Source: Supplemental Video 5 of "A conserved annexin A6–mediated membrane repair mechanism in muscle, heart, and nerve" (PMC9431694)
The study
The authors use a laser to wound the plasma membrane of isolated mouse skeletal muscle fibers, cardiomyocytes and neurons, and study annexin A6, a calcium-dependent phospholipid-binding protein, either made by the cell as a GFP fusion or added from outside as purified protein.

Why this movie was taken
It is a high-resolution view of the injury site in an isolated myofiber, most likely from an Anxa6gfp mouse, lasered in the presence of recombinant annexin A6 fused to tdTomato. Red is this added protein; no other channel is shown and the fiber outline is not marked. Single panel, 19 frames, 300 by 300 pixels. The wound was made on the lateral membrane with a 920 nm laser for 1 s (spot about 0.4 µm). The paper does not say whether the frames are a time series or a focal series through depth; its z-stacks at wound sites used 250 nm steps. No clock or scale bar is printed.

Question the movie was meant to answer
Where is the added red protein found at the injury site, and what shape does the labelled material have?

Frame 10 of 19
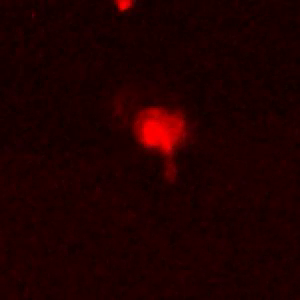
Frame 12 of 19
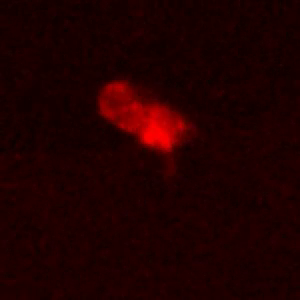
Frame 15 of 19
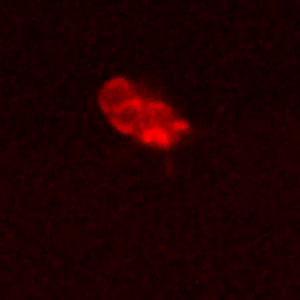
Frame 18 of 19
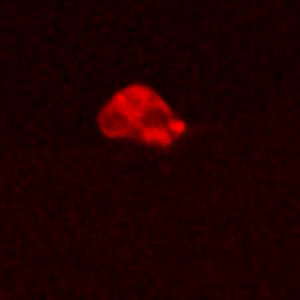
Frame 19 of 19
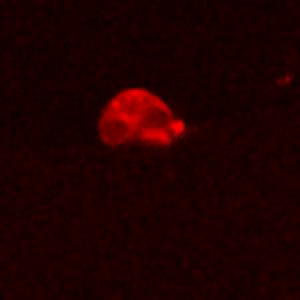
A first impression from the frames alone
Annexin A6-labelled membrane forms a foam-like cap with labelled internal walls. The frames show ring-like compartments pressed together with labelled walls between them. The wall between the outer body and link compartment is stronger than most of the outer rim in frames 14-15, and by frame 19 walls divide the cap around two dark spaces under one smooth rim. Annexin A6 has two annexin cores and can probably join membranes. Inference: the repair cap may be built by gluing blebs into a wet-foam structure, whose walls would give mechanical strength. A double membrane or a wall seen edge-on would also look stronger without any bridging.

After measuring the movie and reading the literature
Labelled walls divide blebs at muscle wound
In one wounded mouse muscle fibre, added annexin A6 outlines hollow membrane bubbles pressed together on the outside, but the shared wall is no brighter than two ordinary touching membranes could be, so the movie does not show that the protein glues them together.

Not tested here: whether annexin A6 joins the membranes, how many membranes form each wall, and whether the walls add strength. There is no membrane dye, electron microscopy or non-bridging control, and the evidence is one cluster on one fibre.

When a muscle fibre is punctured, annexin A6 collects in a cap over the wound. Here the red protein was added from outside. The first reader saw a foam: hollow bodies pressed together, with walls brighter than the rims, perhaps glued by annexin A6.

The shape is real. In 3 of 3 frames (13-15) two hollow bodies of roughly 2 um share a labelled wall, and in frames 18-19 two dark chambers lie under a mostly smooth rim. The cluster is mostly on the bath side of the fibre edge. The later partition is broad and patchy, so a regular foam goes too far.

The brightness argument is weak. The mean wall is 1.28-1.60 times the outer rim but 0.84-1.06 times the link body's own free rim, and 0.51-0.64 of the two added together (axis cuts agree). A simulation with comparable blur gives 1.4-2.1 for a plain double membrane. Against this reading, one end of the wall is 1.1-1.3 times the link rim, and contact medians exceed free medians in 6 of 6 outer or left-body frames. Even the brightest wall points stay at 0.61-0.80 of the summed rims. Extra annexin is therefore not needed, though display gamma, tilt and uneven label prevent counting membranes, and a single septum remains possible.

Time series is more likely than focal series, not settled: a large body appears between frames 10 and 11, and the Methods schedule fits, but Supplemental Fig 3 spaces its points differently.

Walls were seen in 0 of 5 other movies, but this is no real negative: mature myofibre caps are saturated and the other movies show other cells. A hollow ring also appears with the cell's own annexin A6-GFP (Fig 2G), so hollow blebs do not need added protein.

The paper reports blebs and prints this cluster in Fig 7C without discussing walls. The nearest opened paper, PMC7409186, already proposes that annexin A6's two cores bridge and compact excess membrane in the cap. What is left is a multi-chamber shape seen once. A membrane dye with annexin A6, or electron microscopy of the walls, would decide.

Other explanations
1. Bridging with annexin A6 enrichment at contacts: for - annexin A6 can bridge membranes, and the upper wall end is bright; against - no wall point exceeds the summed rims in 3 of 3 frames. About 10%. Bridging at normal label density is not excluded and is compatible with the best explanation.
2. Single shared septum, hemifused wall, or label excluded from the contact: for - mean wall is 0.51-0.64 of the summed rims and 0.84-1.06 of the link rim; against - gamma, tilt and uneven label give the same. About 25%.
3. Overlap at different depths or folds of one envelope: for - high lumen signal; the outer body fades beside the link body in frame 16. Not separable; it overlaps with the best explanation.
4. Focal series instead of time: about 35%. For - no clock, fading tail, z-stacks were taken at the end of runs, and Supplemental Fig 3 plots only about five early points before about 30 s spacing, which does not match a change at frame 10. Against - frame-to-frame correlation drops to 0.893 and 0.905 across frames 10-12; 1496 new pixels appear in frame 11 versus 84-141 per frame before; Methods text gives 10 images at 8 s then 10 at 30 s. My earlier fixed-box signal (10, 10, 86) mixed appearance at frame 11 with a sideways shift at frame 12, so I no longer use it.

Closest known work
Nearest: PMC7409186 (opened by passages). Electron microscopy of laser-damaged human myotubes: the AnxA6 cap is dense, tangled excess membrane outside the cell, and the authors propose that two annexin cores bridge adjacent membranes and compact the cap. Same: bridging/compaction idea, external cap. Differs: tangled filaments, not micrometre hollow chambers; cell-made protein. Left as new: only the multi-chamber shape, in 1 cluster.
PMC9431694 (source, opened): same images, blebs reported, walls not discussed.
PMC8877144 (opened): ANXA4 and ANXA6 proposed to fold membrane into the outside cap.
PMC9800579 (opened): annexin A6 as membrane crosslinker on model membranes; no blebs.
PMC5696365 (abstract in search only): annexin A4/A6 curvature and constriction.
PMC6168566 (opened; searched terms gave no match; abstract only): annexin A2 bridging.

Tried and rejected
First ray tracer put many points in lumens and was dropped for wall values. Saturation rejected as cause of the walls. Enrichment tested by axis cuts, repeat points and a model; not shown. Chambers sought in movies 1 and 4, hidden by saturation. Fixed-box timing argument withdrawn after; timing confidence lowered after Supp Fig 3. Searches found no direct report of annexin A6 bleb foams.

